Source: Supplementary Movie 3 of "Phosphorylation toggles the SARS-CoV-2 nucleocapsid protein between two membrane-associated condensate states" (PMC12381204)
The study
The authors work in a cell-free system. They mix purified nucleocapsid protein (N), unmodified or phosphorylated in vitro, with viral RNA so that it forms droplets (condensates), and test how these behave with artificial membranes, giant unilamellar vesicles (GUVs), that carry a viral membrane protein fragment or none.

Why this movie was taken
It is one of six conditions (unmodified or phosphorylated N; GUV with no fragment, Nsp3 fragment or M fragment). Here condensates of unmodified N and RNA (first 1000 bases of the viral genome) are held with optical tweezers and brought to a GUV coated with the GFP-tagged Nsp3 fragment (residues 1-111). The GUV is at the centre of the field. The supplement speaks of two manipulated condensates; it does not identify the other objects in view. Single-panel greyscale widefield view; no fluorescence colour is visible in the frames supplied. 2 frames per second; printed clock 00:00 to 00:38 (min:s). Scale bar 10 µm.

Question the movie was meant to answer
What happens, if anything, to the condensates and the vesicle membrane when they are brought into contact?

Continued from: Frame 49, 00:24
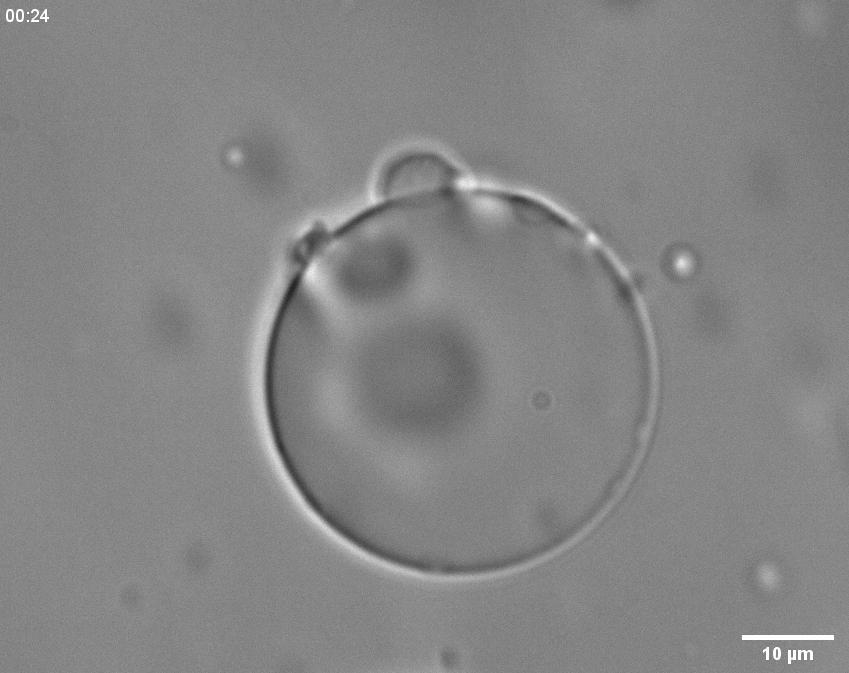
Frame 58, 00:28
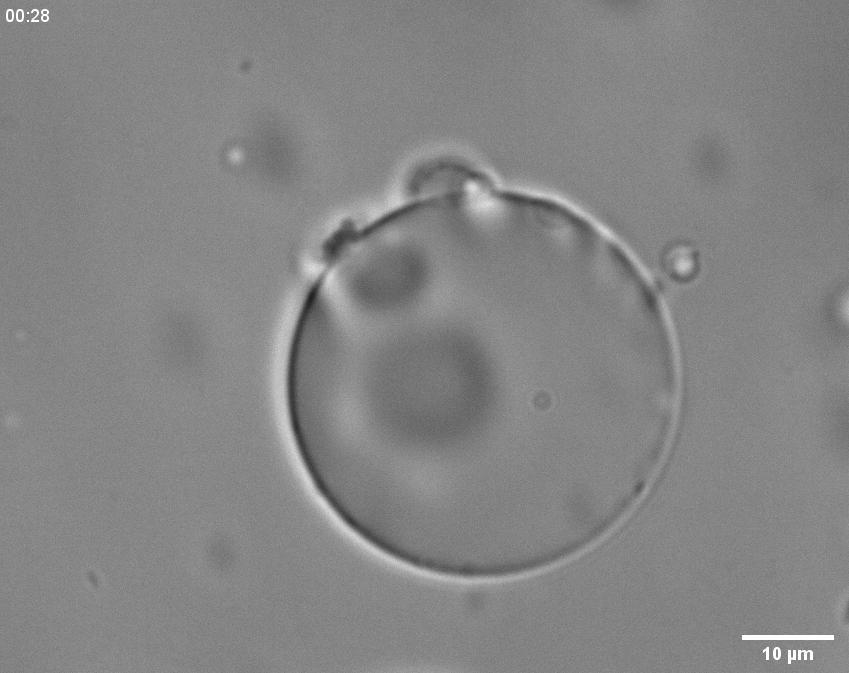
The bead attached to the upper right membrane shows its rounded outline again at 00:24-00:25, standing outside the membrane, before it fades. It was therefore neither swallowed nor spread flat when its outline vanished at 00:23; change of focus explains that better, and probably the later fading of its bright spot too.

The held partner gathers neighbours while it stays put. A small particle reaches it by 00:26, and a larger dark one closes from about 6 µm away to overlap it by 00:27. An optical trap drawing in other objects would do this, so a trapped body is likelier than a stuck one.

The GUV is almost still until 00:27, when another bright bead is swept in from beyond the right flank in steps, as a steered trap would move it. The vesicle shifts 0.7 µm toward that side, then jumps about 2.6 µm in the last 0.5 s as the bead meets or slips past the membrane and blurs, narrowing the gap to the partner without touching. Particles near it move less, so a pull from the trap is likelier than flow. The first pair slips about 1.5 µm clockwise, and the top body's bright spot tucks under its edge, as sliding or tilt would allow. The GUV stays closed.

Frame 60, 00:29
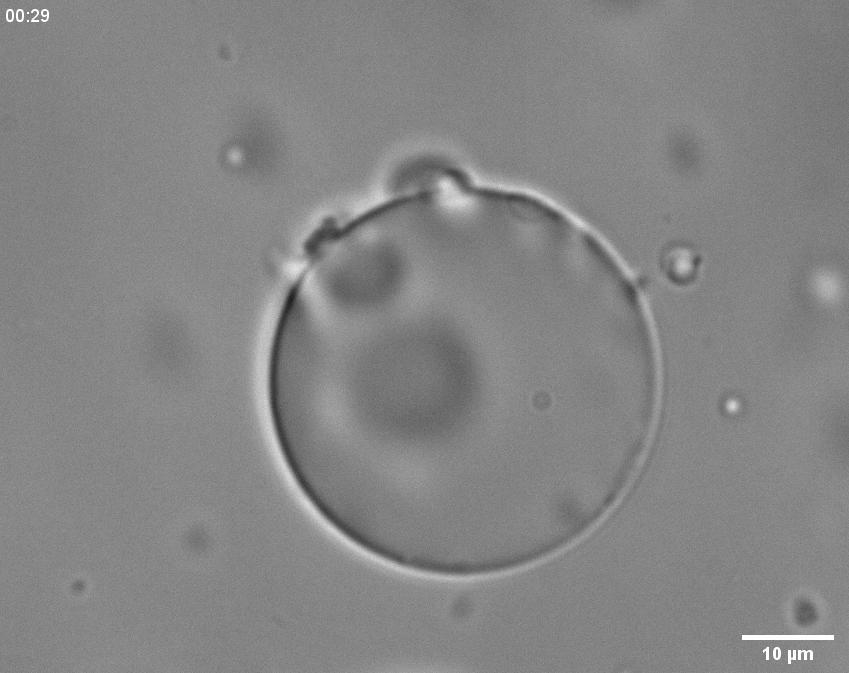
The GUV moves back from the held partner once the steered bead is withdrawn. The bright bead, which had blurred against the right flank at 00:28, reappears in focus about 6 µm outside it and then stands nearly 9 µm away, so it has not stayed attached; whether it truly touched or passed above or below the membrane is unclear. The vesicle retreats about 2 µm, roughly 0.7 µm in the first 0.5 s and more in the second, while most free particles drift the same way by comparable distances. Flow can therefore explain the return, even though the jump that preceded it coincided with the bead's arrival.

The partner resists that drift, with the dark particle still on it, which strengthens the case that it is trapped. The gap reopens without a visible tether, so no bond to the vesicle is evident. The first pair and a small mark facing the partner travel with the membrane. The top body does too, while its bright spot slips about 1 µm farther beneath it; a fluid Nsp3-bearing membrane could allow that slip, although tilt could as well. The top body's interior darkens at unchanged height, as a droplet lying below focus would. The GUV stays closed.

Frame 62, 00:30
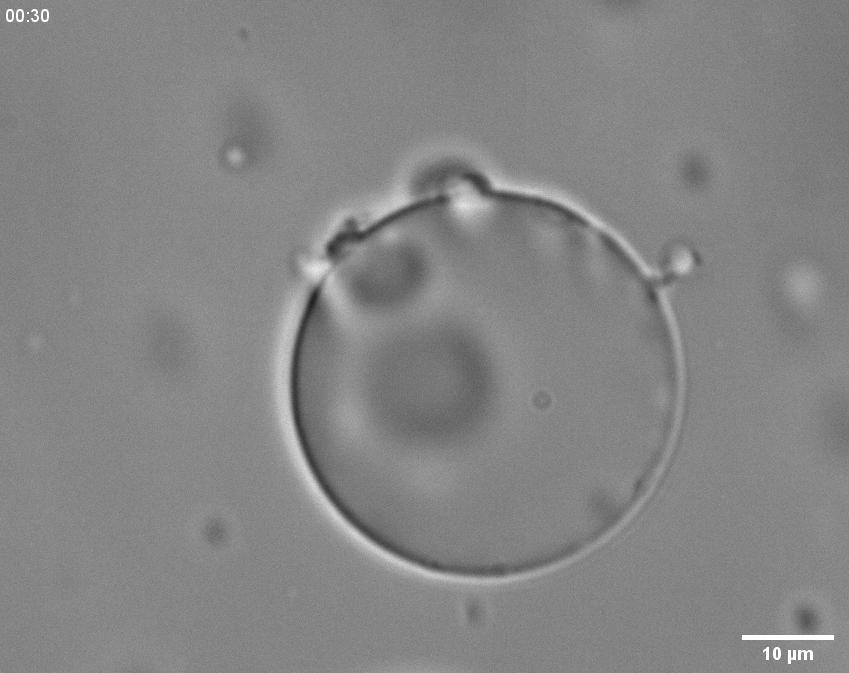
The held partner, a probable condensate, now meets the GUV for the first time, because the vesicle is drawn to its side. The bright steered bead beyond the right flank crosses about 7 µm to the membrane in 0.5 s and sits on it in focus at 00:30, then blurs just inside the outline. As it arrives the GUV moves about 2.5 µm toward that side, some 1.8 µm of it in the last 0.5 s, while the typical free particle moves about 0.5 µm. The trap, acting through the bead or directly on the membrane, is therefore a likelier driver than flow, and the approach says nothing about attraction between N and Nsp3.

The partner stays in place, as a trapped object would. The small mark carried on the membrane now bridges the gap. It could be an adhesive point where N engages Nsp3, but overlap in projection is possible; whether the partner follows when the vesicle next retreats will test a bond. It stays compact, without visible wetting.

The steered bead's blurring is likelier defocus than uptake or spreading, since a faint spot remains. The first pair and top body travel with the GUV, which stays closed.

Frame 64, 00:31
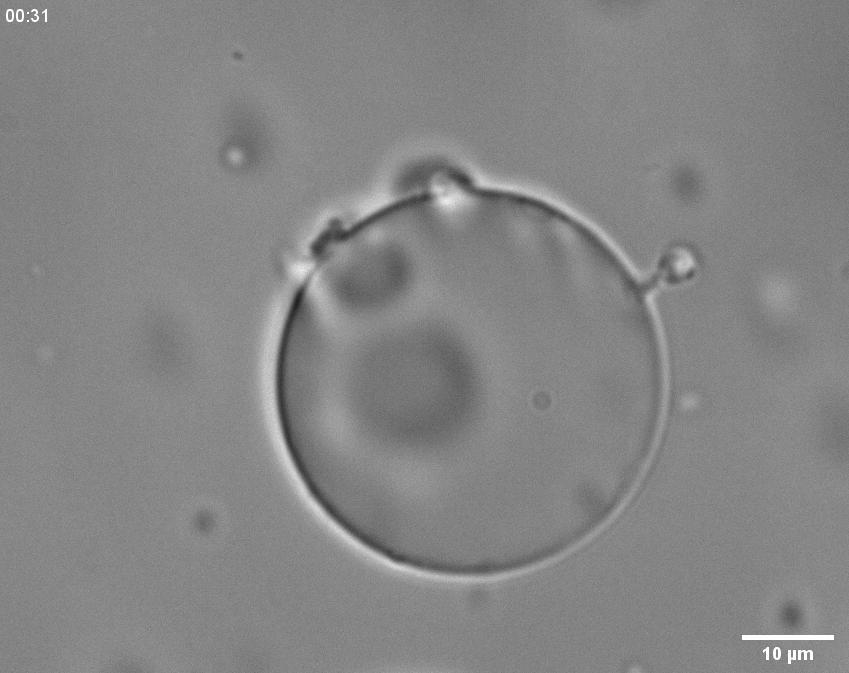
The held partner and the GUV now stay linked as the vesicle pulls away, the strongest sign so far that this probable condensate has adhered. The GUV hardly moves for 0.5 s, then retreats about 1.7 µm, along with several particles near its right side, so flow could drive it. The partner stays within about 0.5 µm, as the trap would require, but this time the gap does not simply reopen: a thin bridge from the partner still meets the membrane, about 1 µm longer than before. Its foot slips roughly 1 µm down the flank, and the outline looks slightly cornered there.

N-Nsp3 contacts, with mobile Nsp3, could hold such a sliding foot. Whether the bridge is stretched condensate, pulled membrane or sticky debris is unclear, and nonspecific sticking remains possible. The partner stays round, without wetting.

The bright body reappears outside the right flank and does not follow the retreating membrane, so it was out of focus rather than taken up. The GUV stays closed.

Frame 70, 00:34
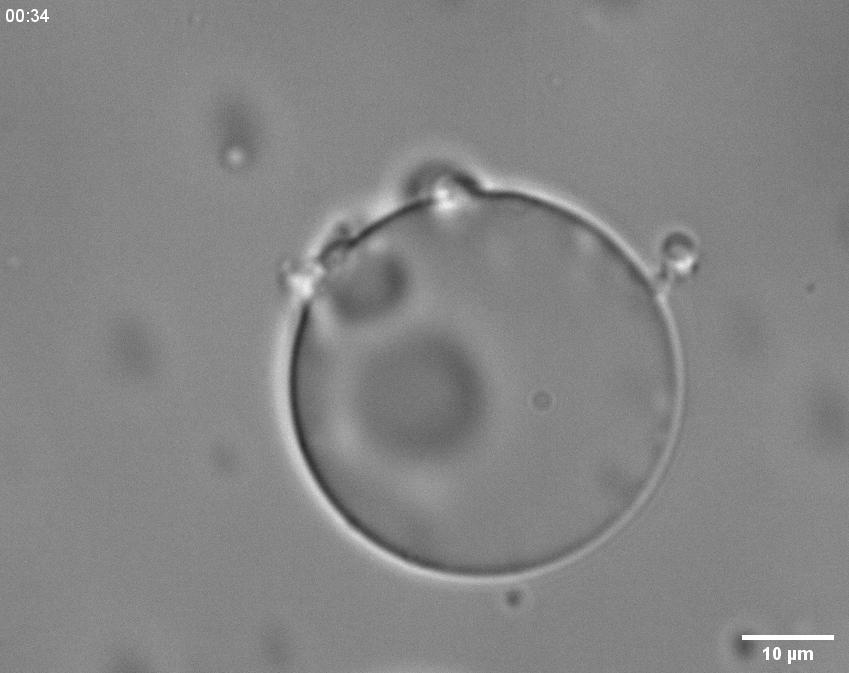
The bridge between the probable condensate and the GUV survives repeated vesicle movement, so it behaves as a compliant attachment rather than a chance overlap. The GUV moves about 1 µm toward the partner by 00:33, reverses within 0.5 s, then approaches again in the final 0.5 s, while the partner stays in place. The bridge foot follows the membrane each time and keeps nearly the same place on its contour. Multivalent N-Nsp3 contacts could anchor it, though nonspecific sticking remains possible.

The approaches come while the bright steered bead is close to the right flank, and the reversal comes as it is drawn about 4 µm farther out. Nearby particles move less than the vesicle when it approaches, so the trap probably pulls it and flow helps carry it back. The bead blurs at the membrane by 00:34, probably from focus.

A dark body approaches the partner from about 9 µm away, accelerates over the last 4-5 µm, and overlaps it by late 00:33. Another such capture strengthens the case for an optical trap. The two have not rounded into one by 00:34, but the newcomer's identity is unknown, so this says little about condensate fluidity.

The first pair and the top contact lag about 1 µm along the membrane, as sliding or tilt would allow. The GUV stays closed, without visible wetting.

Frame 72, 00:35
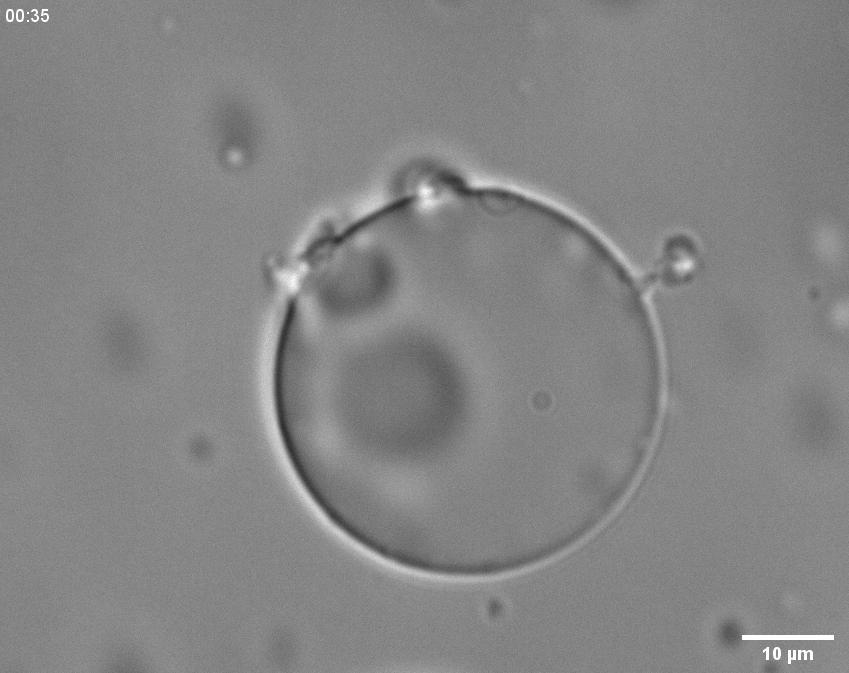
The bridge between the probable condensate and the GUV now works like a tether under load. The vesicle retreats steadily, about 1.7 µm in 1 s, along with several free particles drifting the same way, so flow is probably pulling it. In the first 0.5 s the held body is drawn about 0.5 µm after the vesicle; in the second it returns while the bridge lengthens by about 1 µm. A body pulled off its trap centre and then restored as its link gives way would do this.

The bridge foot keeps its place on the membrane, so the link yields along its length rather than by sliding, as it seemed to at 00:31. N-Nsp3 contacts could anchor the foot, but nonspecific sticking remains possible, and whether membrane or condensate is being stretched is unresolved.

The captured cluster stays lobed, without visible rounding. The first pair and top dome travel with the GUV, which stays closed. The shallow profile inside the top membrane reappears, probably through focus.

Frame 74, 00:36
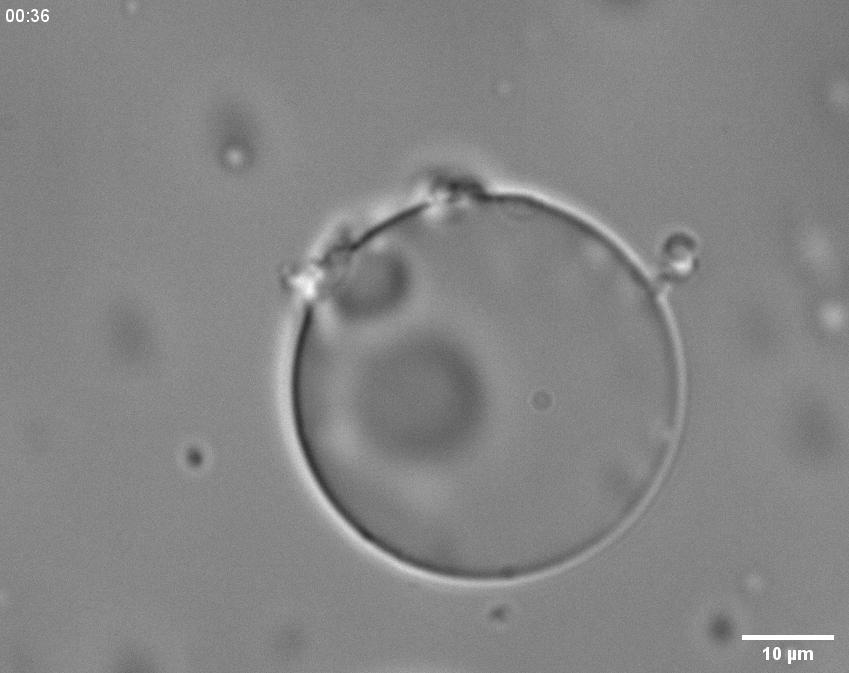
The bridge between the probable condensate and the GUV shortens as readily as it lengthened, so it behaves as an extensible link. For the first 0.5 s the vesicle barely moves while particles around it drift only slightly on average, so there is little load to judge. It then jumps nearly 2 µm toward the held body's side, with nearby particles moving less than half as far. The vesicle therefore leads the fluid, as it did in earlier jumps when the steered bead was at the right flank. Only a faint blurred spot is seen there now, so a trap pull is probable rather than shown; link retraction could help.

The bridge foot travels with the membrane and the strand shortens without visible slack. A tension-bearing membrane tube would do that, though a strand of condensate remains possible; N-Nsp3 contacts may anchor its foot. The held cluster stays lobed, without wetting.

The first pair follows the GUV. The top body loses its clear rounded edge in the last 0.5 s; tilt or a drop farther out of focus is likelier than flattening, since a nearby membrane profile blurs too and a faint halo keeps its height. The GUV stays closed.

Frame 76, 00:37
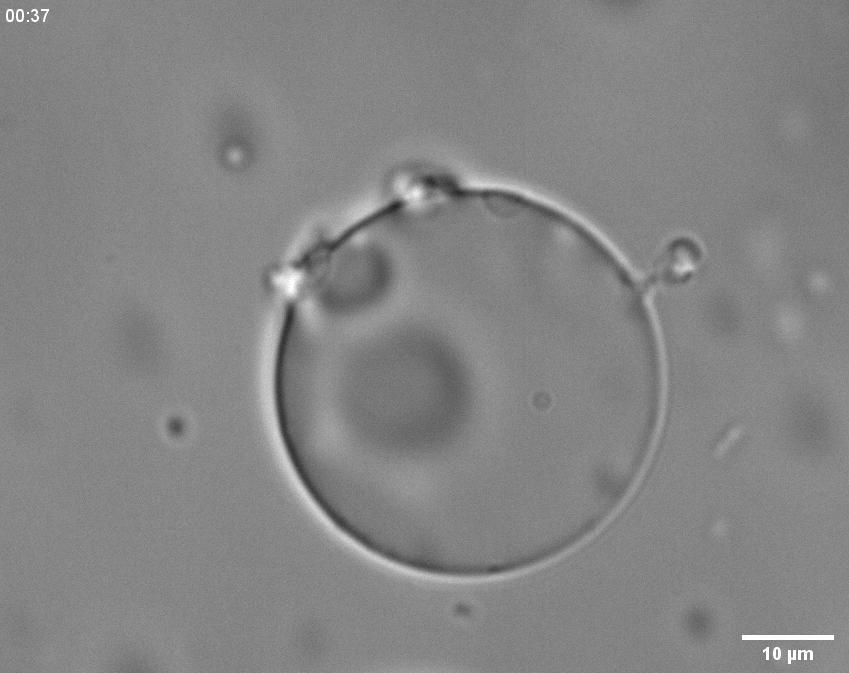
The bridge stretches again and still holds, completing another extension after the shortening at 00:36. The GUV retreats about 2 µm, some 1.4 µm of it in the first 0.5 s, while the held body stays within about 0.5 µm. The link becomes roughly 1 µm longer, its foot keeps its place on the contour, and the membrane there comes to a slight point, as a surface under local pull would. N-Nsp3 contacts could anchor it, though nonspecific sticking remains possible.

Many free particles drift the same way by 2.5-4.5 µm, slowing where the GUV slows. Flow therefore probably drives the retreat; the GUV's lag could reflect restraint by the link, but its size and depth matter too. A bright bead is visible again at 00:37, about 9 µm beyond the right flank, and streaks along as if steered. If it is the bead repeatedly brought to this flank, it formed no lasting bond, unlike the linked body.

The first pair travels with the membrane, while the top body slides about 1.5 µm toward it. Its rounded rim reappears, so its fading at 00:36 was mainly focus or tilt, not complete flattening. No spreading, fusion or rupture is visible.

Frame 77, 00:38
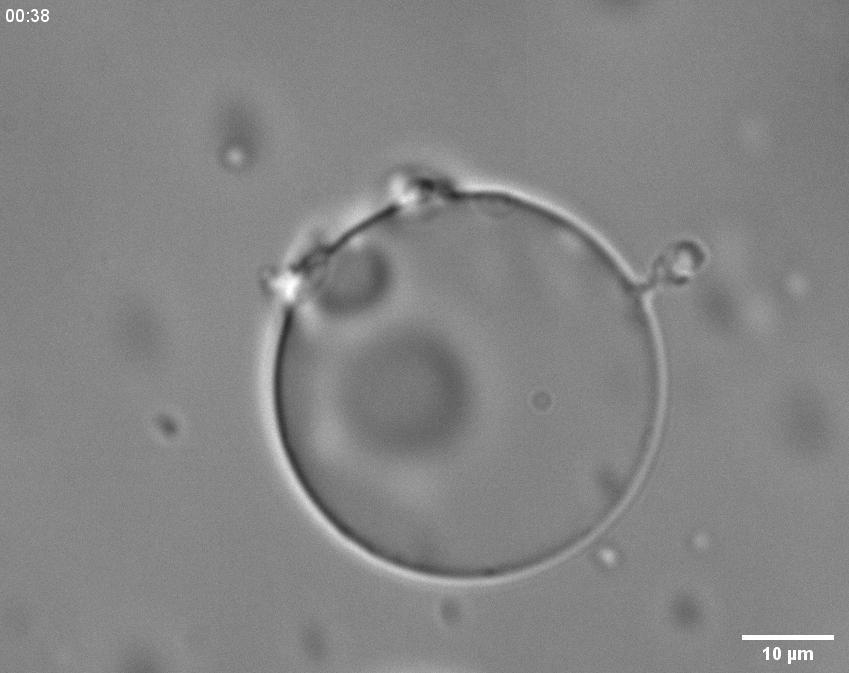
The GUV now holds almost still against the surrounding flow, as a vesicle restrained by its link would. Its outline shifts less than about 0.5 µm, while many free particles drift 1-3 µm away from the held body's side. One upper-left particle barely moves, so flow probably varies with depth and restraint is not proven. The held cluster stays in place but looks more elongated toward the GUV, with a rounded lobe beside the bridge foot. Load could draw it out that way, though rotation of its separate lobes is also possible.

The first pair and top body slip only about 0.5 µm along the membrane and stay attached. The movie therefore ends with persistent, partly mobile adhesion and an extensible link, but no clear wetting, engulfment, fusion or rupture. N binding to the Nsp3 fragment is a plausible cause, possibly without phosphorylation; only the fragment-free condition can show that this adhesion is specific.

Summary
This reconstitution asks whether N-RNA condensates, held together by many weak contacts, adhere to a membrane displaying Nsp3, and whether adhesion then deforms either partner. The GUV, about 43 µm across, already carried small particles at 00:00. Traps brought at least three bodies to it. A two-lobed body, formed when a second droplet joined the first in its trap, reached the upper left flank by 00:03 and stayed attached after the vesicle stopped jerking at about 00:10. An 8 µm body, held above the vesicle from 00:05, landed on top at 00:14 and then sank below focus. It is probably the larger condensate that the movie's legend says falls from the focal plane after release. A small bead left its trap position beyond the upper right flank at 00:20 and attached by 00:21. Its partner stayed held, met the displaced GUV at about 00:30 and became linked to it through 00:38. Another bright bead, steered to the right flank from 00:27, was withdrawn without lasting attachment. The GUV stayed closed at its original diameter.

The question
Largely yes for attachment, no for wetting. Delivered bodies stay on the membrane and follow it, and the link to the held body survives repeated vesicle retreats with only a slight local point in the membrane. None visibly spreads: the small bead's outline, lost at 00:23, stands outside the membrane again at 00:24-00:25, so focus explains its loss better than engulfment, and the larger body's shrinking dome is better explained by sinking than by flattening. Wetting should be visible in this kind of view, since phosphorylated N on the same Nsp3 membrane spreads into broad caps in Supplementary Movie 4. In the fragment-free condition with unmodified N, Supplementary Movie 1, a condensate touches the GUV and is pulled away without attaching. Together these support Nsp3-dependent sticking without wetting by unmodified N, although one movie each, unlabelled N and pre-existing particles limit the claim. Rupture and fusion are not seen.

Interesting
1. The link lengthens and shortens by about 1 µm without visible slack (00:31-00:37). It could be a membrane tube, stretched condensate or debris, since a mark already sat there at 00:00. Extensibility is fairly certain, identity is not. Separate lipid and N labels, with trap force measured during retraction, would distinguish them.

2. The larger body loses height from 7.5 µm (00:14) to about 4.4 µm (00:22) while its edge stays rounded and the membrane line crosses it. A sphere sliding some 12 µm below the equator while still touching would do this, so contacts may slide in a fluid membrane under the droplet's weight. I am fairly sure it sinks, unsure that it stays bound. Focal stacks and GFP-Nsp3 bleaching, compared with gel-phase lipids, would test this.

3. The vesicle lies nearly still between manipulations but shifts 1-2 µm, and up to 2.6 µm, along a line within about 10° of the body being handled (first pair, top body, small bead, steered bead). In the last episode nearby fluid follows more closely than distant fluid, so a pull at the contact is likelier than flow for the approaches. Adhesion could transmit it, but the laser could also pull the membrane directly. Repeating the approach with an empty trap would separate them.

